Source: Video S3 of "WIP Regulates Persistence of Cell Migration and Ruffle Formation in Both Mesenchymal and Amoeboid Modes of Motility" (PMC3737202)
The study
The authors compare cells from normal mice and mice lacking WIP, using lung fibroblasts and B lymphocytes, to test what WIP does in cell movement and in forming actin-rich protrusions.

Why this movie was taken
It is the control (WIP +/+) film of a pair; the other shows WIP −/− cells. Primary mouse lung fibroblasts were grown on glass coverslips for 12–24 h, serum starved for 8 h, then placed in a Dunn chamber with 15% fetal calf serum in the outer well to form a gradient. Single panel, phase contrast, 37°C, no fluorescent marker. The paper states one frame every 5 min for 8 h, but the file has about 252 distinct frames, more than this predicts, so the real time per frame is unsure. No clock or scale bar is seen in the first and last frames. The paper does not say which side of this view faces the serum, or what the bright bands at top and bottom are.

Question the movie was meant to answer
How do control fibroblasts move in a serum gradient, in speed, direction and steadiness of path?

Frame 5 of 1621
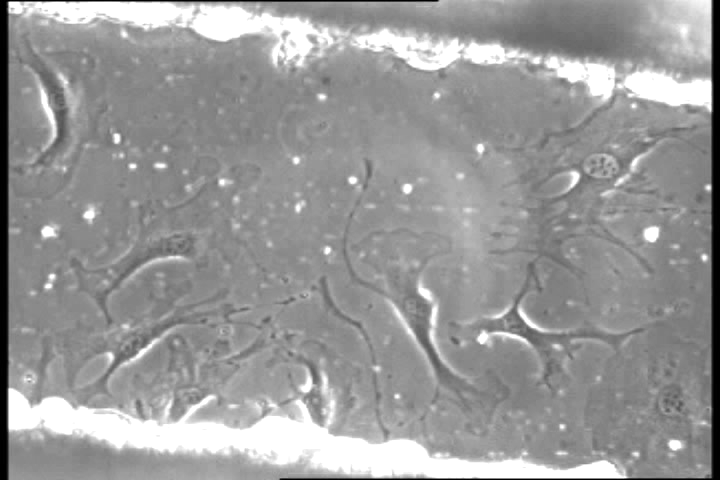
These are primary mouse lung fibroblasts with WIP intact, adhering to glass as mostly separate cells, with some crowding along one bright band. A fibroblast crawls by polymerising actin into a thin lamellipodium at the front, gripping the glass through integrin adhesions, and using myosin II to pull the body forward and release the tail. Serum carries attractants such as PDGF and LPA. In fibroblasts generally, PDGF receptors act through PI3K and Rac to drive Arp2/3-based protrusion, while LPA promotes Rho-driven contraction. WIP binds actin and the Arp2/3 activator N-WASP, whose stability it supports only in part because related proteins can stand in, and knocking WIP down disrupts fibroblast chemotaxis to PDGF [PMC3397550]. This film sets the baseline for cells lacking it: how fast, how straight and in what direction they travel.

At this point the cells are well spread but share no obvious axis. The central cell spreads a thin, ruffle-edged fan from one end and a smaller forked lamella from the other, so its front is not yet certain. Its neighbour is stellate, with concave edges between arms, as expected when contractility pulls the membrane taut between adhesions. Close by, a very flat cell shows a nucleus with several dark nucleoli and many fine processes. One frame cannot reveal migration, and the serum side is unknown, so no front can yet be called chemotactic.

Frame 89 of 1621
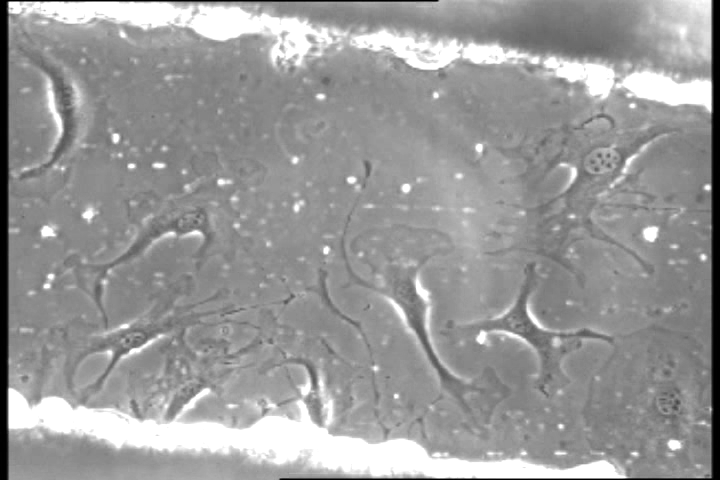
The fibroblasts are now crawling slowly, and their steps are uncoordinated. The clearest mover, the isolated cell above the crowded group, gradually carries its nucleus and thick body into the thin lamella spread along its upper side, by roughly a nuclear length. This takes five camera images, or about 25 minutes if the stated 5-minute spacing holds. Its forked rear narrows but the tip stays stuck, so actomyosin is probably pulling the body forward faster than the rear adhesions let go. A short arm left beside the nucleus probably marks another lingering adhesion.

The central cell keeps its broad fan and carries its nucleus about two-thirds of a nuclear length toward it as the body slims, making the fan the likelier front, though the opposite lamella persists. Its stellate neighbour shortens the arm pointing toward the large flat cell, while its lower arm widens into a small lamella. Late on, the flat cell with prominent nucleoli loses its margin reaching toward the nearby bright band and forms a dark curl, probably a retracting or ruffling edge.

Two cells favour the same side, too few to claim chemotaxis.

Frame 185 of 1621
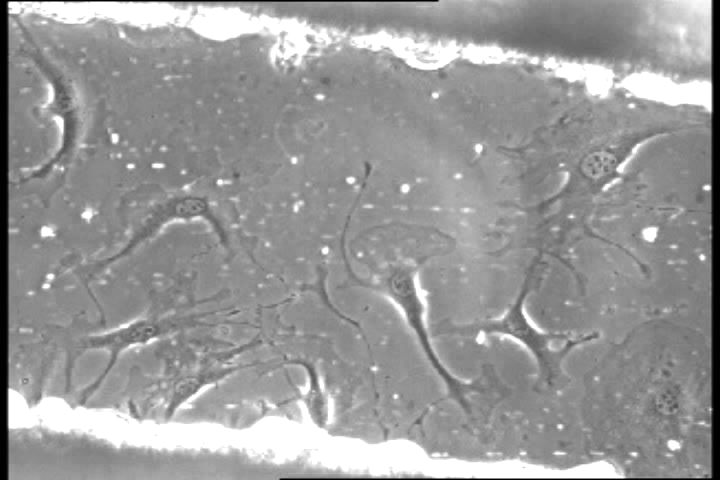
The fibroblasts now show two linked parts of crawling: the nucleus moves forward and the rear thins. The isolated cell carries its nucleus and arched body another part of a nuclear length the same way, while its forked tail draws out from a thick stalk to a thread still anchored near the crowded cell. Contraction is probably emptying the tail faster than its adhesions let go. The arm beside its nucleus, which I read as a lingering adhesion, instead lengthens, swings outward and gains a faint lamella, so it may be a competing protrusion.

In the central cell, the nucleus now sits at the base of the persistent fan and the opposite lamella thins, strengthening the case for the fan as front, though the fan itself barely advances. The stellate cell extends its upper arm toward the nucleolus-rich flat cell and further withdraws the arm facing the large flat one. Near the bright band, the dark curl has gone, fitting transient ruffling or retraction.

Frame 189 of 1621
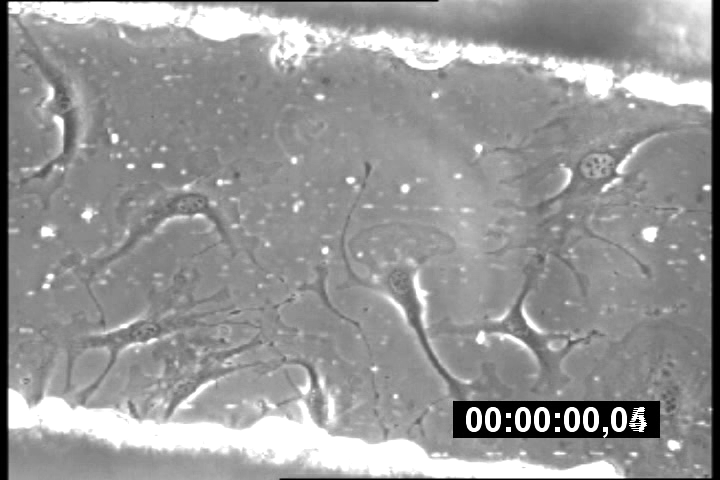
The fibroblasts keep their polarity over this very short interval, and only their thin margins visibly remodel. The stellate cell's upper arm, beneath the nucleolus-rich cell, gathers its broad end into a small dark knot, while its lower arm spreads a little wider and its side arm keeps a thin, beaded tip near the large flat cell. Arm ends probably change first because local actin assembly and adhesion turnover need not move the whole body. The knot could be a ruffle or a retracting end; phase contrast alone cannot separate these. The nucleolus-rich cell also rearranges its fine processes.

The central cell's nucleus stays at the base of its fan, and the isolated cell's forked tail remains attached, so neither cell clearly completes another step. The clock that has appeared starts at zero and probably counts playback frames, since such reshaping could not take hundredths of a second; it gives no migration speed.

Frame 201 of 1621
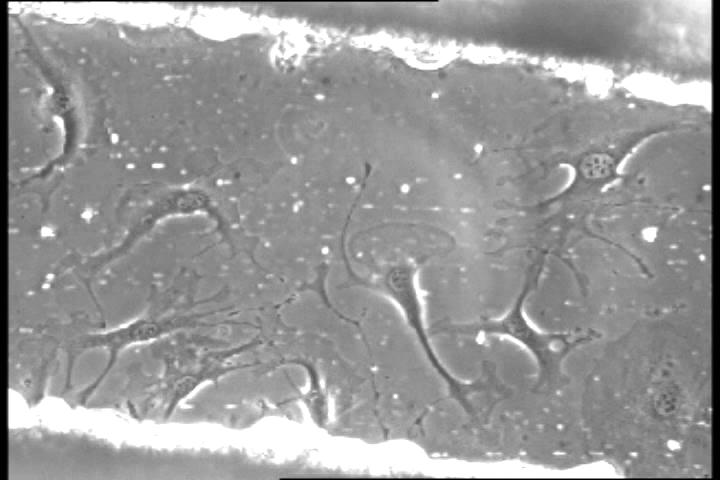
The fibroblasts look perfectly still while the clock runs, then all take on new margin shapes together as it disappears. This is not a pause followed by a shared response. One camera image is held while the clock counts playback frames, and then the next image arrives. The whole film advances this way, about 90 images each held for roughly 18 file frames, so the change here is one ordinary step, about five minutes at the stated frame rate, and the clock says nothing about migration speed.

The differences are real changes in shape. The stellate cell's dark knot has thinned into a slender, tapered arm end, fitting a transient ruffle or gathered edge better than a lasting adhesion. The gap between its side and lower arms is smaller and rounder, perhaps because thin membrane is filling it. The nucleolus-rich cell keeps its nucleus in place but has a more sharply curved edge beside it, probably membrane drawn taut by contraction between adhesions.

The central cell keeps both its fan and its opposite lamella, now uncovered, with its nucleus still near the fan. Polarity therefore holds while edges remodel within minutes, but no cell shows a clear forward step.

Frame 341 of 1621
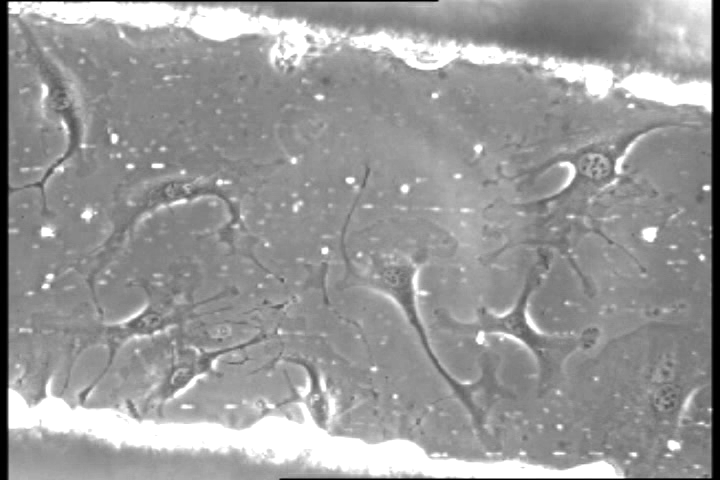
The fibroblasts spend this interval withdrawing and reorganising processes more than travelling. The isolated cell carries its nucleus about half a nuclear length, partly forward but also sideways, away from the arm beside it. That arm meanwhile gains a small dark lamella and a long thin tip, supporting the competing-protrusion reading, while the tail thread is still attached. Pulled from several anchored ends, the cell probably turns much of its force into tension along the arched body rather than net movement.

The stellate cell's upper arm ends late as a blunt, dark tip beneath the nucleolus-rich cell, and its side arm gathers into a rounded knob beside the large flat cell, which now shows a sharper margin there. Contraction or contact-triggered retraction could explain both. In the crowded group, overlapping lamellae thin and one cell shortens its outer end.

The central cell's nucleus barely moves and its fan looks flatter without advancing, so stable polarity is not yet producing travel.

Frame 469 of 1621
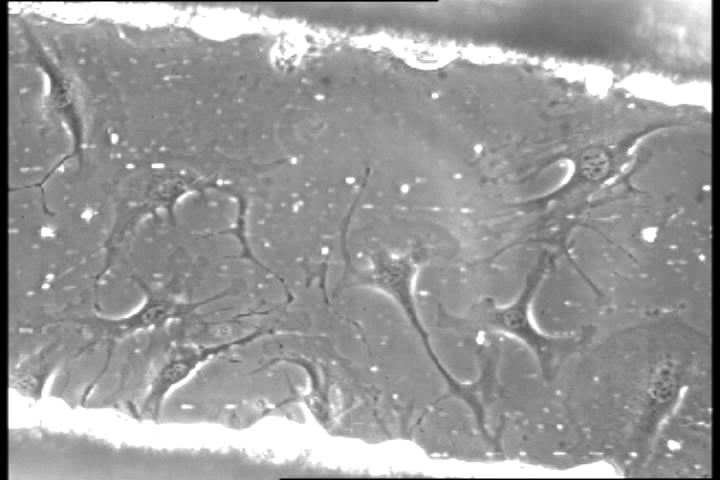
The fibroblasts still reorganise more than they travel, and tension now shows clearly in the isolated cell. Its nucleus barely shifts while its smooth inner arch breaks into scallops between short strands, which suggests that contractility is drawing the edge inward between remaining attachments. The arm beside its nucleus thins into a branched cord and loses its small lamella, while its tip stays extended. That weakens my competing-front reading: the arm may now act more as a tether opposing the still-attached tail.

Edges can also refill. The nucleolus-rich cell pushes cytoplasm and fine processes into the taut notch beside its nucleus, and the lowest crowded cell smooths into a spindle. The stellate cell's knob disappears, while the large flat cell's far edge straightens and draws closer to its nucleus.

Another cell brings its nucleus out beside the bright band, genuine displacement, whereas the central cell's fan still does not advance. These responses share no direction that would indicate chemotaxis.

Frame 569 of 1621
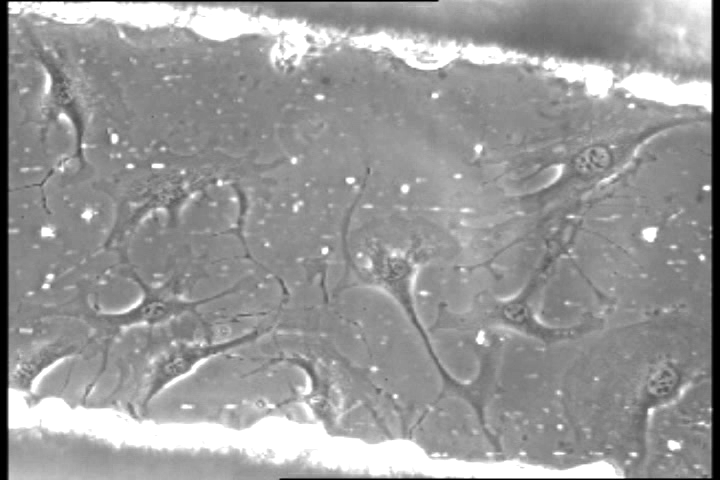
The stellate fibroblast is simplifying its shape, probably because adhesions under competing arms fail while others hold. Its lower arm shortens first, drawing up from beside the large flat cell's margin until only a smooth concave edge remains, and the lamella facing the central cell also withdraws. Meanwhile its side arm broadens and lengthens along that margin, and its upper arm pushes farther beneath the nucleolus-rich cell, passing through a brief dark ruffle. The nucleus hardly moves, so this redistributes protrusion between two arms rather than completing a step. Contact with the flat cell could have triggered the loss of the lower arm, but the side arm grows beside the same cell, so contact alone does not explain it.

The large flat cell draws its rear edge into a sharp notch beside the nucleus, fitting continued contraction between anchored points. The cell emerging from the bright band advances a little more, exposing a long taut edge. The central cell keeps its fan without travelling, and no shared direction has emerged.

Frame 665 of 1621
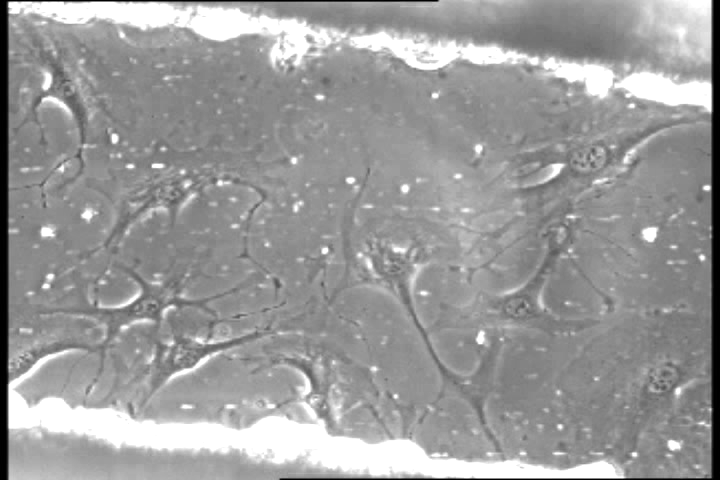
The crowded fibroblasts are losing shared thin lamella, probably because contractility peels weakly attached membrane back to stronger anchors. About midway through the interval, a gap opens between the cell with the round window and the spindle cell below it, then widens to leave a taut strand bridging them. Their nuclei barely separate, so these are edges withdrawing rather than cells parting.

The isolated cell's nucleus also stays nearly in place while the elbow of its side arm swings outward and the arm thins to a cord, its far tip still held. This fits a loaded tether.

The large flat cell does the opposite, spreading membrane back into most of the notch beside its nucleus, so that contraction was reversible. The stellate cell's side arm fades into a much thinner sheet and its upper arm gathers into a round knob, so last interval's gains do not become a step.

The central cell keeps its fan without travelling; still no common direction appears.

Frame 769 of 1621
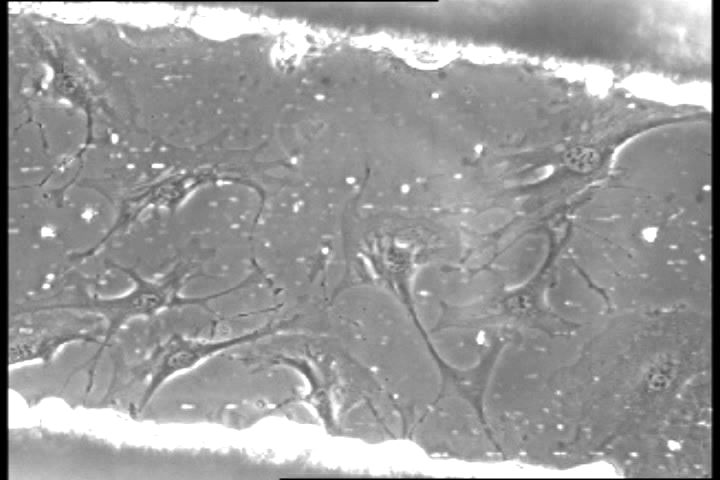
The isolated fibroblast rearranges its rear without taking a step. The tail branch running to the round-window cell is distinct early, then fades from view, while the remaining tail fills into a thicker, blunt-ended process that swings outward. Phase contrast cannot show whether the branch let go or only became too thin to see, so I cannot call this a rear release. The nucleus barely moves and the side arm stays taut, so the remaining anchors probably still hold the cell, and the refilling rear weakens my earlier picture of a tail simply being emptied. Fine processes also spread beyond the nucleus on the side-arm side.

Respreading is common elsewhere. The round-window cell partly fills its opening, the nucleolus-rich cell narrows its notch, and the stellate cell regrows pointed lamella toward the central cell while its round upper knob draws out into a narrower loop, so that knob was transient. The large flat cell stays well spread. Actin-driven protrusion is probably refilling what contraction had cleared.

The central cell's fan still ruffles without advancing. Cells respread on different sides, which gives no sign of chemotaxis.

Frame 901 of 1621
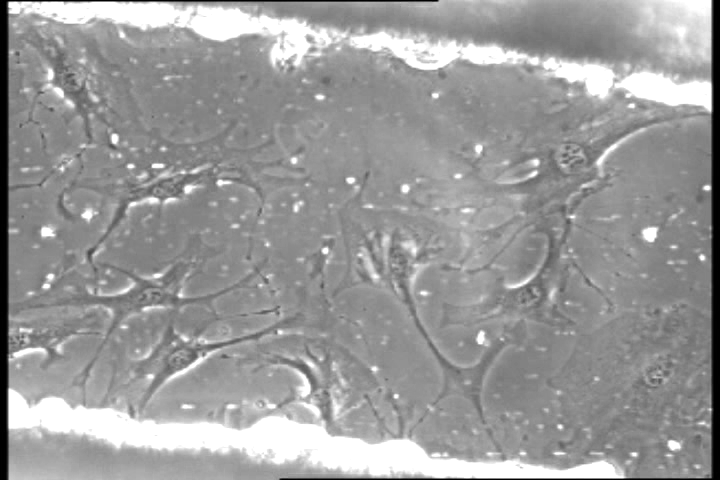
The isolated fibroblast is pulling in its weakly held edges while its nucleus stays nearly in place, so contraction is again reshaping the cell rather than moving it. The small loop and processes beneath the nucleus withdraw late, leaving a taut, scalloped edge, and the body slims along the arch. The tail loses its outward branch and gathers into a dark knot, drawn back by perhaps half a nuclear length. A thread from this knot to the round-window cell shows again partway through, so that link either survived below visibility or was made afresh. The side arm also remains held.

The nucleolus-rich cell shifts its nucleus slightly away from its taut notch, whose edge follows. Late on, the stellate cell carries its nucleus about half a nuclear length toward its upper arm and the side arm, while its lamella facing the central cell broadens. The central cell keeps its fan without travelling. Small, differently directed shifts still give no sign of chemotaxis.

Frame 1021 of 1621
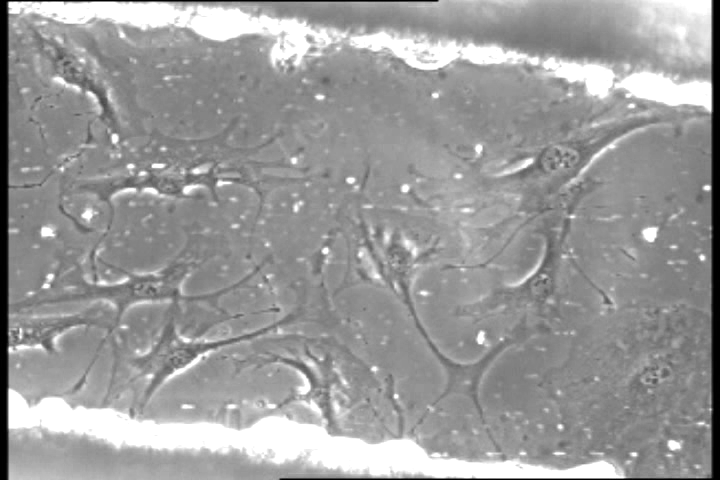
The isolated fibroblast is now emptying its tail: the thick process thins progressively, its dark knot shrinks away, and only a beaded thread still reaches the round-window cell. Meanwhile the body thickens sideways beyond the tail's base, while the nucleus shifts only slightly. Cytoplasm is probably being squeezed or drawn into the body while the remote adhesion holds. The refilling I saw earlier was therefore reversible and did not rule out an emptying tail.

The stellate cell couples shape change to movement more clearly, carrying its nucleus about half a nuclear length toward its upper arm as the lamella facing the central cell thins and its side arm narrows to a thread. The nucleolus-rich cell keeps shifting its nucleus away from its notch, and the notch edge smooths and follows, which suggests continued rear contraction.

Near the other end of the same bright band, a cell slims into a spindle with one taut, concave side. The central cell's nucleus stays put. Movements still share no direction.

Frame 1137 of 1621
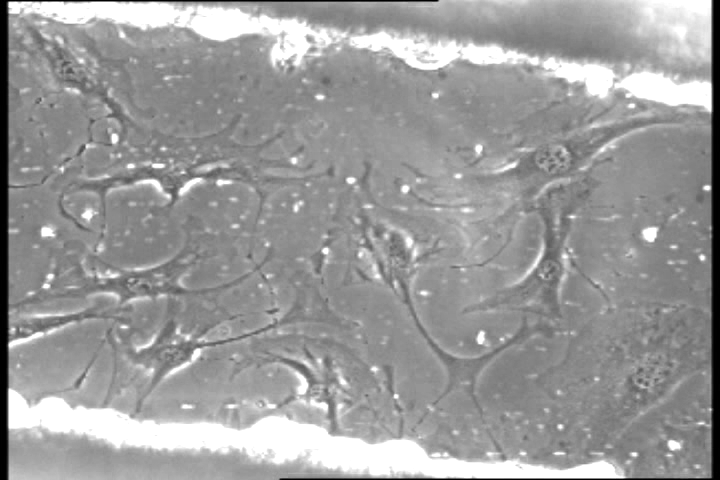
The stellate fibroblast now turns its rearranged arms into a sustained step. Its nucleus moves roughly another half nuclear length toward the upper arm, the same direction as last interval, while that arm broadens beneath the nucleolus-rich cell. The body thickens and the lamella facing the central cell becomes a sharply pointed triangle with a concave trailing edge. Actin-driven spreading ahead and myosin contraction behind are probably acting together, with that triangle's tip and the thin side arm still anchored.

The isolated cell instead gains tension without travelling: its several scallops merge into two broad arcs meeting at a cusp beneath the nucleus, as if intermediate attachments fail and the load concentrates on one. Its tail thread persists. The crowded cell at the view's edge loses its spur into a long taut margin, while the large flat cell forms another indented edge, showing its earlier refilling was temporary too.

The central cell stays put. One persistent step does not establish chemotaxis.

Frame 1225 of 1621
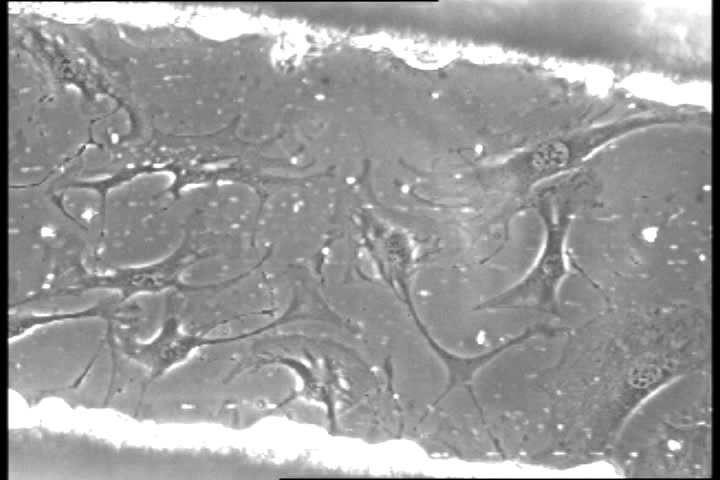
The stellate fibroblast continues its step in the same direction for a third interval, carrying its nucleus roughly another 0.4 of a nuclear length toward the upper arm. Its waist narrows, its base lifts, and the triangular trailing lamella shortens slightly at its tip, so contraction is probably now moving the rear as well as stretching it. The thin side arm still holds.

The isolated cell also starts to travel again. Its nucleus, which sat above the cusp, slides more than half a nuclear length along the arched body toward the side arm, away from the tail. The arc on the tail side advances behind it and draws the cusp into a thin, slanting strand. The cusp is therefore probably becoming a rear attachment that the nucleus has passed.

The large flat cell uses similar tension with less travel: its indented edge deepens gradually into a smooth arc close to the nucleus, which shifts only slightly. This could begin a rear, but its earlier notch reopened.

In the crowd, the cell at the view's edge sends short, blunt processes into the gap beneath the round-window cell, probably fresh local protrusion. The central cell's nucleus stays put. The two clear movers head different ways, one toward the upper bright band and one along the lane.

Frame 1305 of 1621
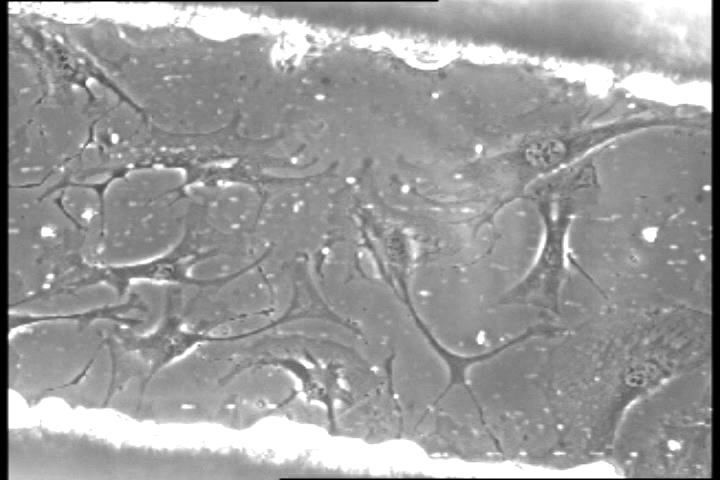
The round-window fibroblast now couples rear withdrawal to movement. Its nucleus slides about half to three-quarters of a nuclear length, mostly late, toward the open oval between its forward arms and slightly toward the upper bright band, while the margin above the crowded gap pulls up into a straight, taut edge. Contraction is probably clearing that side, but a short strand still crosses the gap. The processes of the cell at the view's edge thicken and fork within the gap without crossing it, so that protrusion is local so far.

The stellate cell narrows further, and the outer tip of its trailing triangle draws back toward the body. Its nucleus moves on by more than a third of a nuclear length in the same direction, so rear release and nuclear travel go together; its side arm remains anchored.

The isolated cell carries its nucleus a further half to three-quarters of a nuclear length along its arch, leaving the slanting strand behind. The strand thins as the tail-side arc broadens, fitting a weakening anchor, yet the tail thread holds. The central cell keeps its nucleus nearly in place, but its opposite lamella gathers into a narrow Y, so that end is being stretched rather than led. The movers go along the lane or toward the upper band; none goes back toward the crowded band.

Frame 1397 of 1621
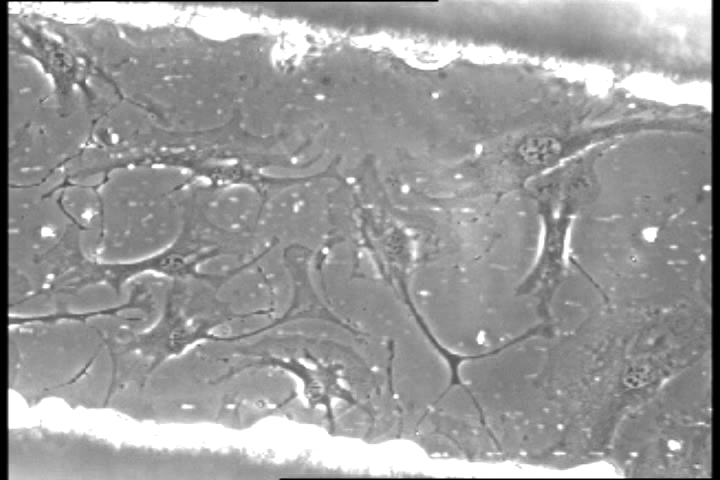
The stellate fibroblast clears its rear and keeps moving. Its trailing triangle narrows late to a small end with a thread toward the central cell's Y, while the upper arm rounds into a broader sheet. Its nucleus advances about two-thirds of a nuclear length into the narrow waist, mostly late, so contraction is probably stripping membrane from rear adhesions and pushing or pulling the nucleus through at the same time; the side arm still holds.

The round-window cell extends its step, sliding its nucleus about another half nuclear length the same way as its straight margin over the gap bows into a dome. The isolated cell carries its nucleus about a third of a nuclear length farther along the arch and drains the dark wedge at its tail base; its slanting strand thins, yet the tail thread persists.

The spindle at the other end of the upper bright band withdraws its thick outer process to a bent strand, and its body draws back toward the band. The large flat cell softens its deep arc as membrane respreads beside the nucleus, weakening the idea that this was a new rear. The central cell keeps its nucleus in place. The stellate and round-window cells both gain ground toward the upper band, a shared lean but not proof of a heading set by serum.

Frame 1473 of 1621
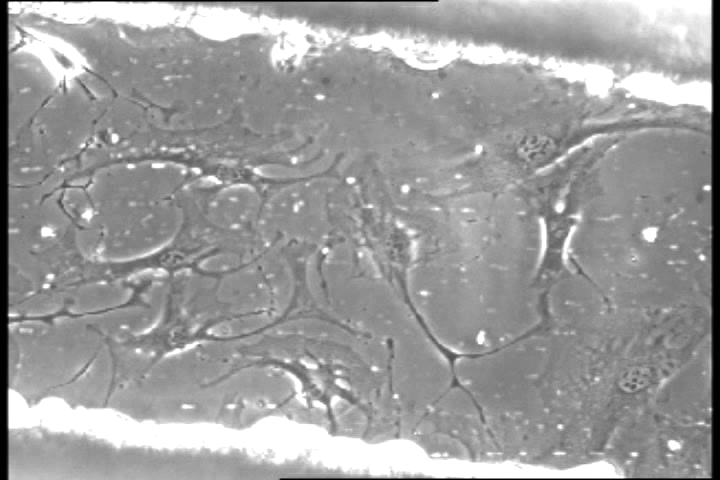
The spindle fibroblast at the far end of the upper bright band abruptly gathers itself up. Its concave margin tightens first and blunt stubs stretch out; then, within a single camera step of about five minutes, the body slims, draws toward the band and turns phase-bright, meaning it has become thicker. Forked threads remain as retraction fibres, so cortical contraction is probably outpacing adhesion release at their tips. This could be a forceful rear retraction, mitotic rounding or early detachment; no blebs or chromosomes decide between them.

The stellate cell narrows its front while it keeps moving: the broad sheet on its upper arm shrinks to a narrow strip and its trailing end drains to a thread toward the central cell's thinning Y, yet its nucleus advances about another half nuclear length toward the upper arm. Loss of spread membrane at the front therefore does not stop the body, which contraction is probably still carrying.

The isolated cell's slanting strand thins and its tail thread partly fades, but it faded before and reappeared, so release is unproven. The central cell's nucleus stays put. The stellate cell continues toward the upper band, while most other nuclei hardly move.

